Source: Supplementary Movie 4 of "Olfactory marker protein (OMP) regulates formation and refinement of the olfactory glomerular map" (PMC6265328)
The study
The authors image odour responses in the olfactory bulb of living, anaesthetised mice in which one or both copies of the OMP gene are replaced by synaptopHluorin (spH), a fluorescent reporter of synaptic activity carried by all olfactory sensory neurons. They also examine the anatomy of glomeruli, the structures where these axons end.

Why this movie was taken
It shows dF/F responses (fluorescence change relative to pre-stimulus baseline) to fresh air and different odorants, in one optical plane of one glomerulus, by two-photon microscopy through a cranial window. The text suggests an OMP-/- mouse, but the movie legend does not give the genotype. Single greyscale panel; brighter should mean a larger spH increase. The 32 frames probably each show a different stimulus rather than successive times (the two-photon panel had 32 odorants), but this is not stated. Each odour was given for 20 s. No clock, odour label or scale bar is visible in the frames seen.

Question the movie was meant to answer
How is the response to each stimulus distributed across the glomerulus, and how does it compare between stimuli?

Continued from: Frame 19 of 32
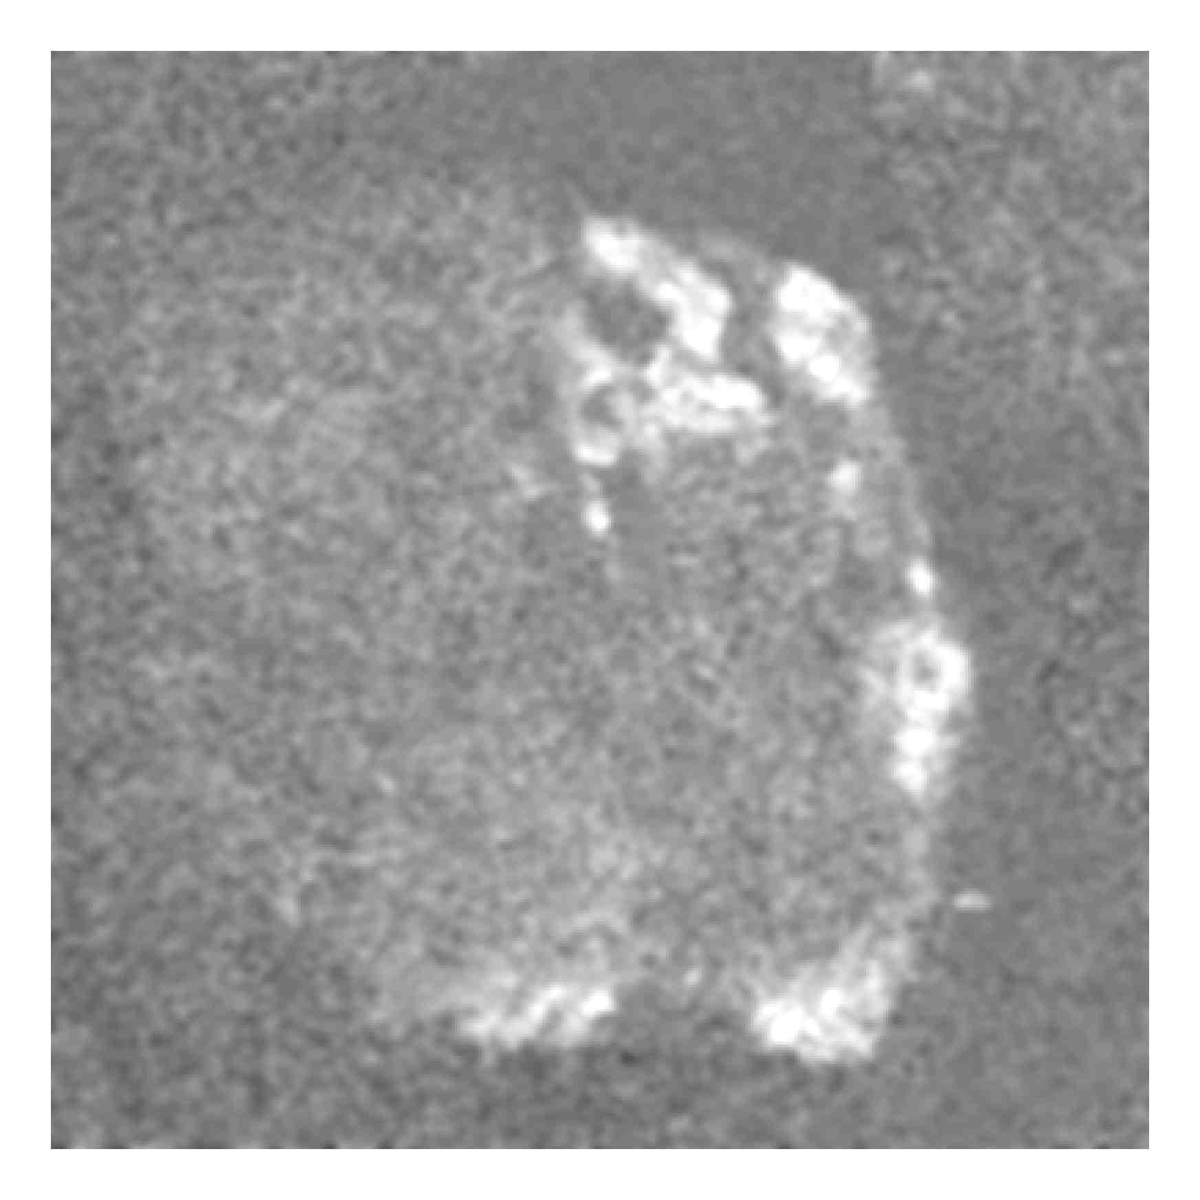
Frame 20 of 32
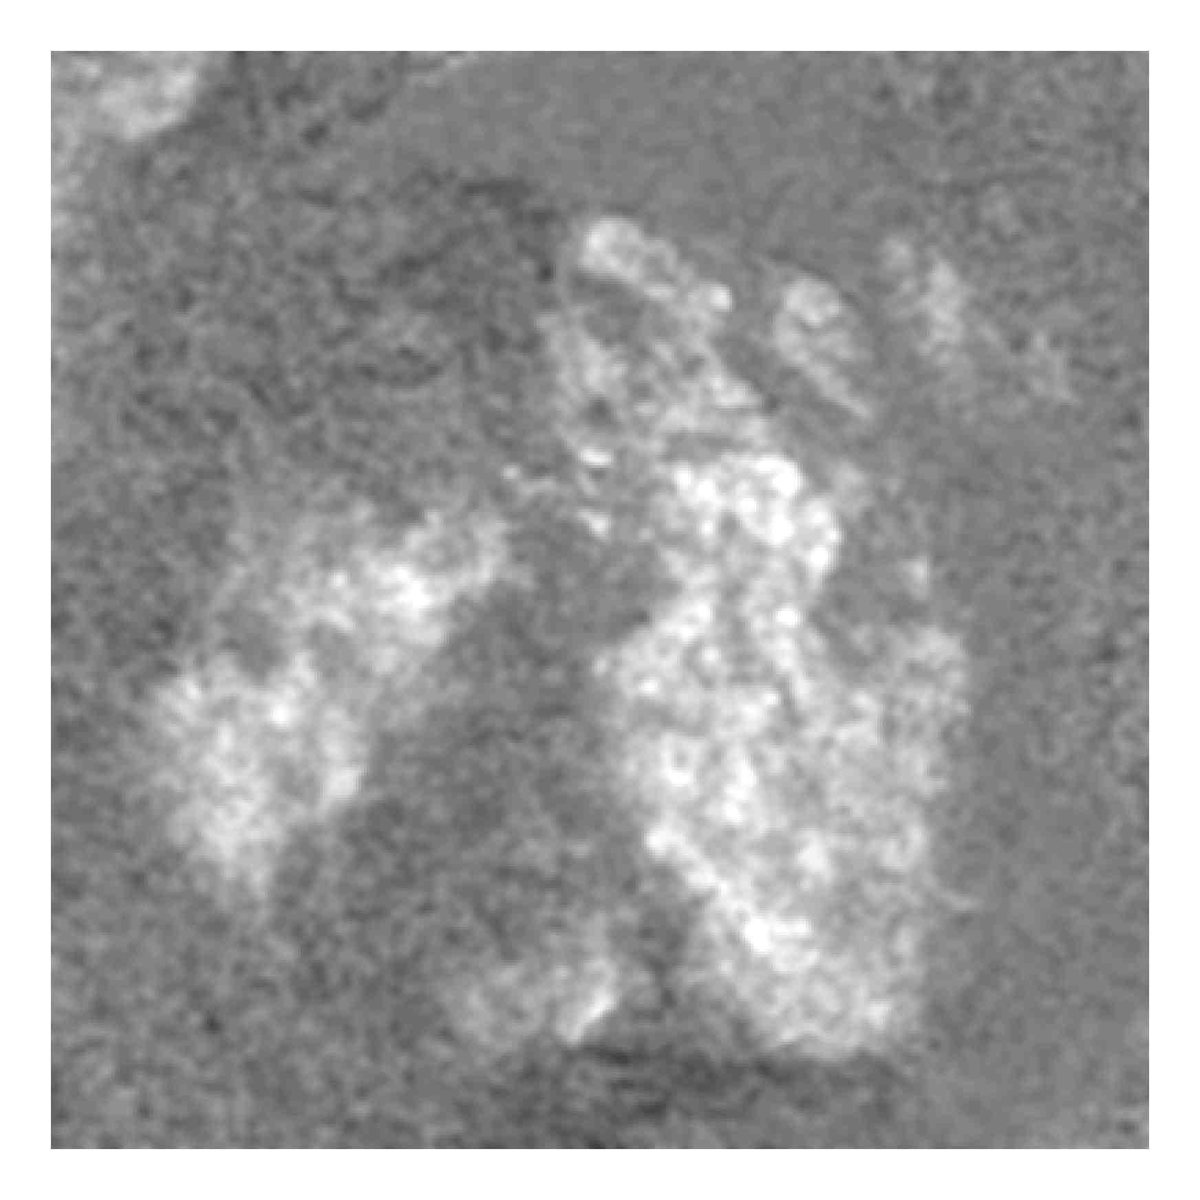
This stimulus drives release from two axon groups that earlier stimuli recruited separately: the flank domain with its partner patch across the neuropil, and, more weakly, the rim bundles of frame 19. SpH fills the flank territory that the rim patches had enclosed, while the rim cluster, the bundle beside it and the basal patches stay lit but dimmer. The core between the two flank-type domains remains silent, so the rim can release without the core. That strengthens the case for a third, rim-preferring population. The odour probably activates both groups' receptors, with a weaker match for the rim's, although receptors are not labelled.

The rounded quiet pockets in the rim cluster persist, which favours fixed structures such as cell bodies or dendrites. The core stays at the level it has in silent trials, so strong flank release does not visibly suppress it. Only the outer edge of the quiet shoulder and the band below the base look slightly low; both border bundles of incoming nerve axons, where a small movement changes the signal most. Small areas of neighbouring neuropil also respond.

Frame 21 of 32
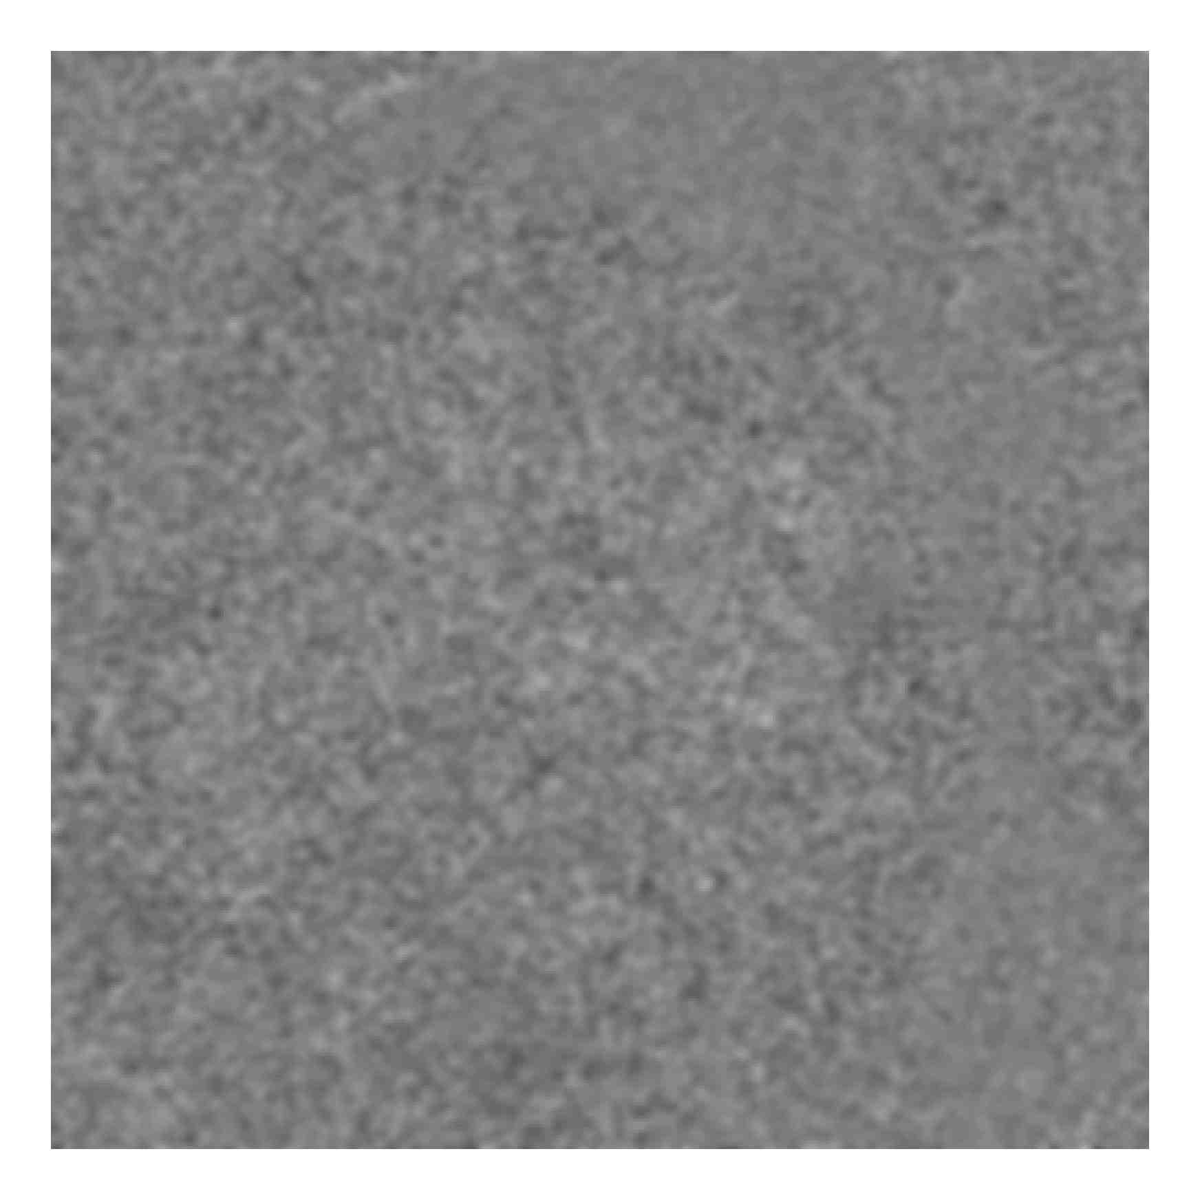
This stimulus evokes no clear release from any of the three proposed axon populations. SpH is flat across the flank domain, its partner patch and the rim bundles that answered in frame 20, and the core and neighbouring neuropil are quiet too, as expected for fresh air or an odour outside all these receptors' ranges. A faint lift in the upper flank territory stays within the grain, so I would not call it release.

The core sits no higher than it did in frame 20. Strong release from flank and rim had therefore left it where a silent trial leaves it, which gives no sign of inhibition between compartments. No dip traces the flank or rim domains. If this recording did follow frame 20, their vesicles had largely been retrieved and reacidified before the new baseline, but the order remains unknown.

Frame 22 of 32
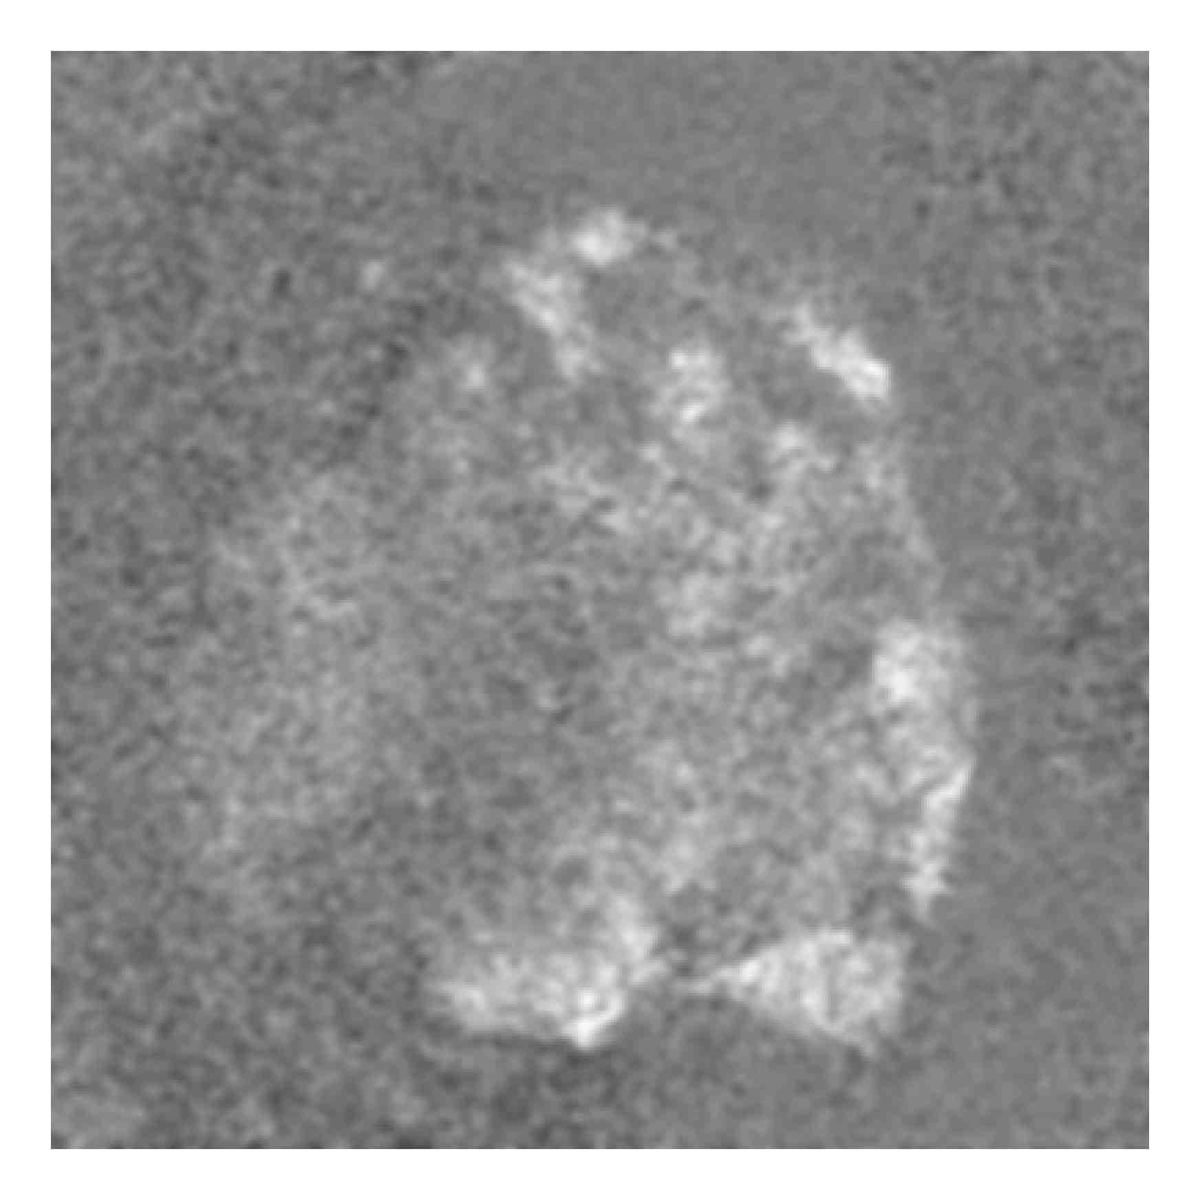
This stimulus recruits mainly the rim-preferring axons, with a weaker response from the flank domain and its partner. SpH rises most in separate bundles around the upper margin, down the side and at the base. Their outlines differ from frames 3 and 19: the cluster breaks into narrower pieces and the side patch reaches further toward the base. These shapes match labelled bundles at a slightly deeper level of the same glomerulus at rest, so the plane has probably sunk along the same rim axons, and a new axon group is not needed. A softer lift fills the flank territory and its partner across the neuropil, while much of the core between stays near baseline.

Frame 20 showed the opposite balance, with flank strong and rim weak. The change of depth could contribute, but a weak response shortly before frame 19, at a depth closer to this one, lit flank and partner without the rim. Independently tuned axon groups, probably with different receptors that this odour activates unequally, remain the better explanation. Scattered or out-of-focus light could add to the soft lift, but it would not easily spare the core.

The tapering basal patch points toward its neighbour across a quiet gap, perhaps one axon bundle leaving this plane. Neighbouring glomeruli show no clear release.

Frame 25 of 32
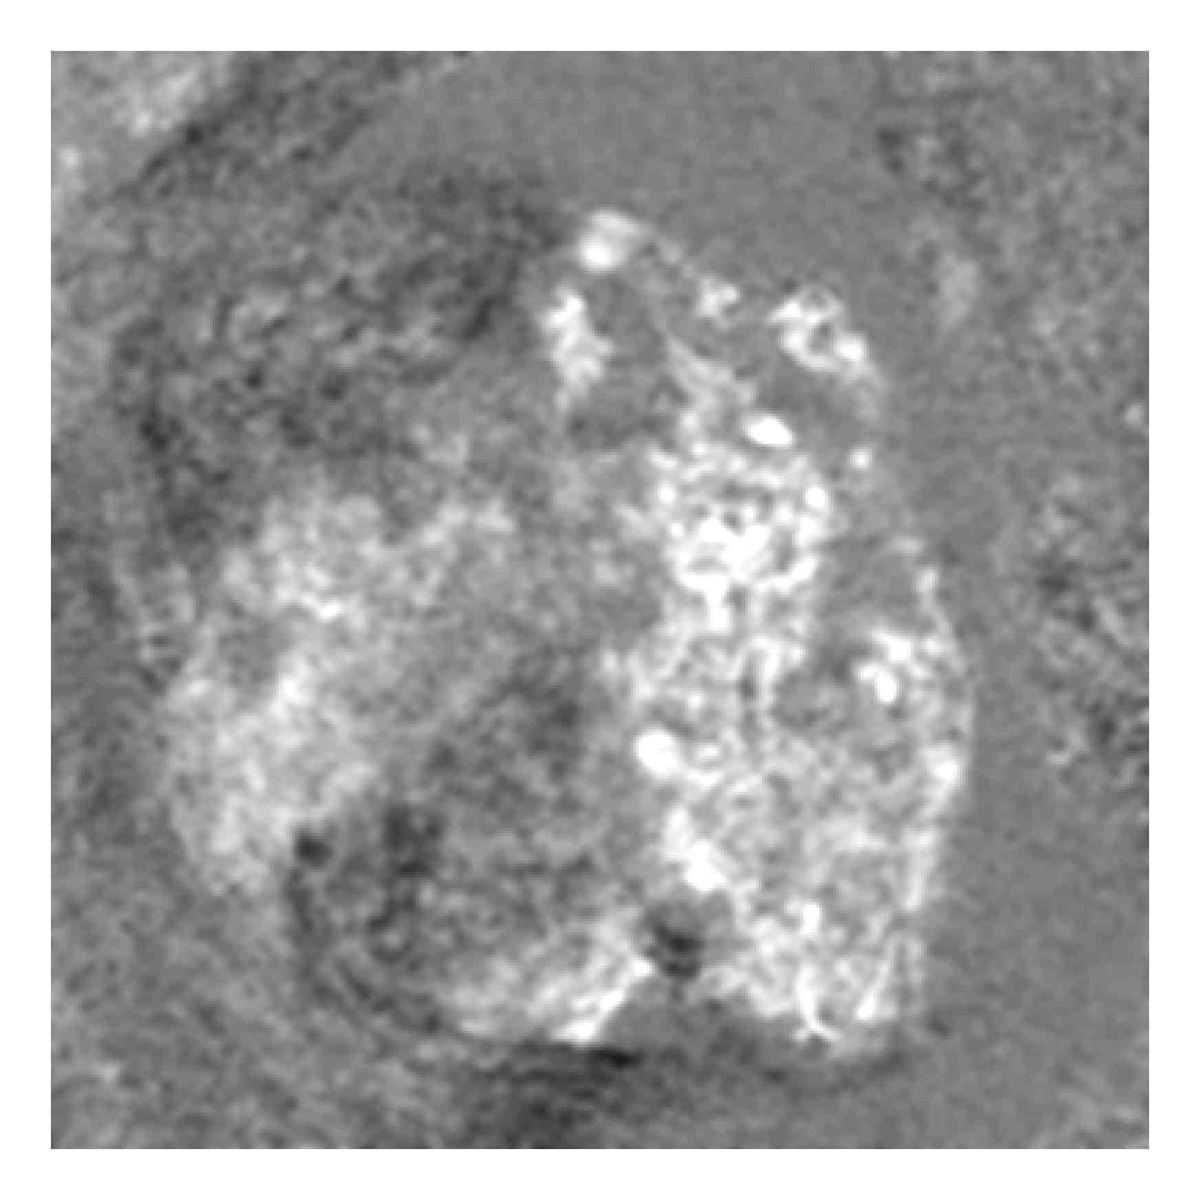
This stimulus drives strong release from the flank axons and their partner patch across the neuropil, with the rim bundles at the upper margin and base joining in. The two preceding stimuli did nearly the reverse: they recruited mainly the rim, at two strengths, with only a faint lift of flank and partner. Because these recordings lie at nearly the same depth, this reversal is firmer than the one between frames 20 and 22, and it again favours independently tuned axon groups, probably with different receptors. Very bright ovals within the flank are mostly bright at rest too, so they may be dense axon bundles or large terminals.

The outer part of the quiet shoulder and one side of the lower core fall below baseline, where the shoulder-core population released earlier. The incoming nerve bundles beside the glomerulus, which hold axon shafts and few release sites, fall about as far, and the dips are deepest where resting brightness changes steeply with depth. A small movement along the depth axis therefore explains them better than suppression. Local interneurons can inhibit these terminals through GABA-B and D2 receptors (PMC7304284), but this frame is not good evidence that they do so here. Dark bands along the base, beside bright nerve axons, fit the same movement.

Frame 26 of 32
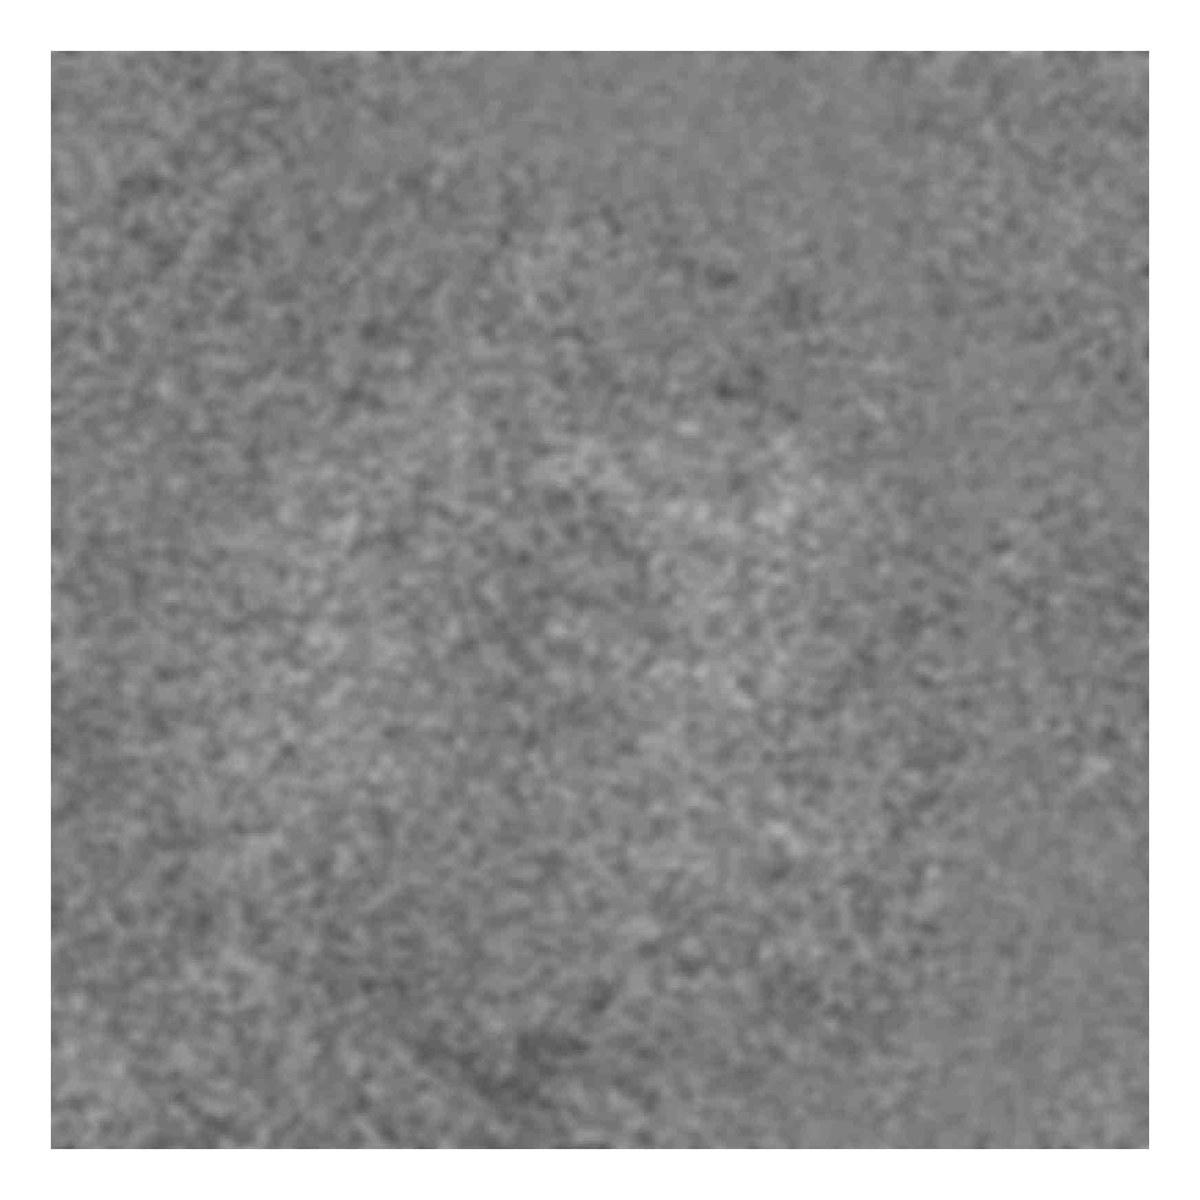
This stimulus drives no strong release from any of the three proposed axon populations, as expected for fresh air or an odour that poorly matches their receptors. The flank domain, its partner patch and the rim bundles that released in frame 25 are all close to baseline, and so is the neighbouring neuropil. SpH does show a very faint lift in the upper flank and the partner patch, roughly in the outlines of those two domains, much as in frame 4. Weak release from that population, perhaps spontaneous or driven by airflow, is therefore possible, but it barely exceeds the grain.

The shoulder and core that dipped in part in frame 25 are back at their usual silent level, as expected if tissue movement in that one recording caused the dip. A dim area persists below the base without any strong release nearby; it follows the bright nerve bundle there, so it need not reflect suppression by active neighbours. If the order is sequential, the lack of a flank-shaped dip suggests its vesicles had largely reacidified before this baseline.

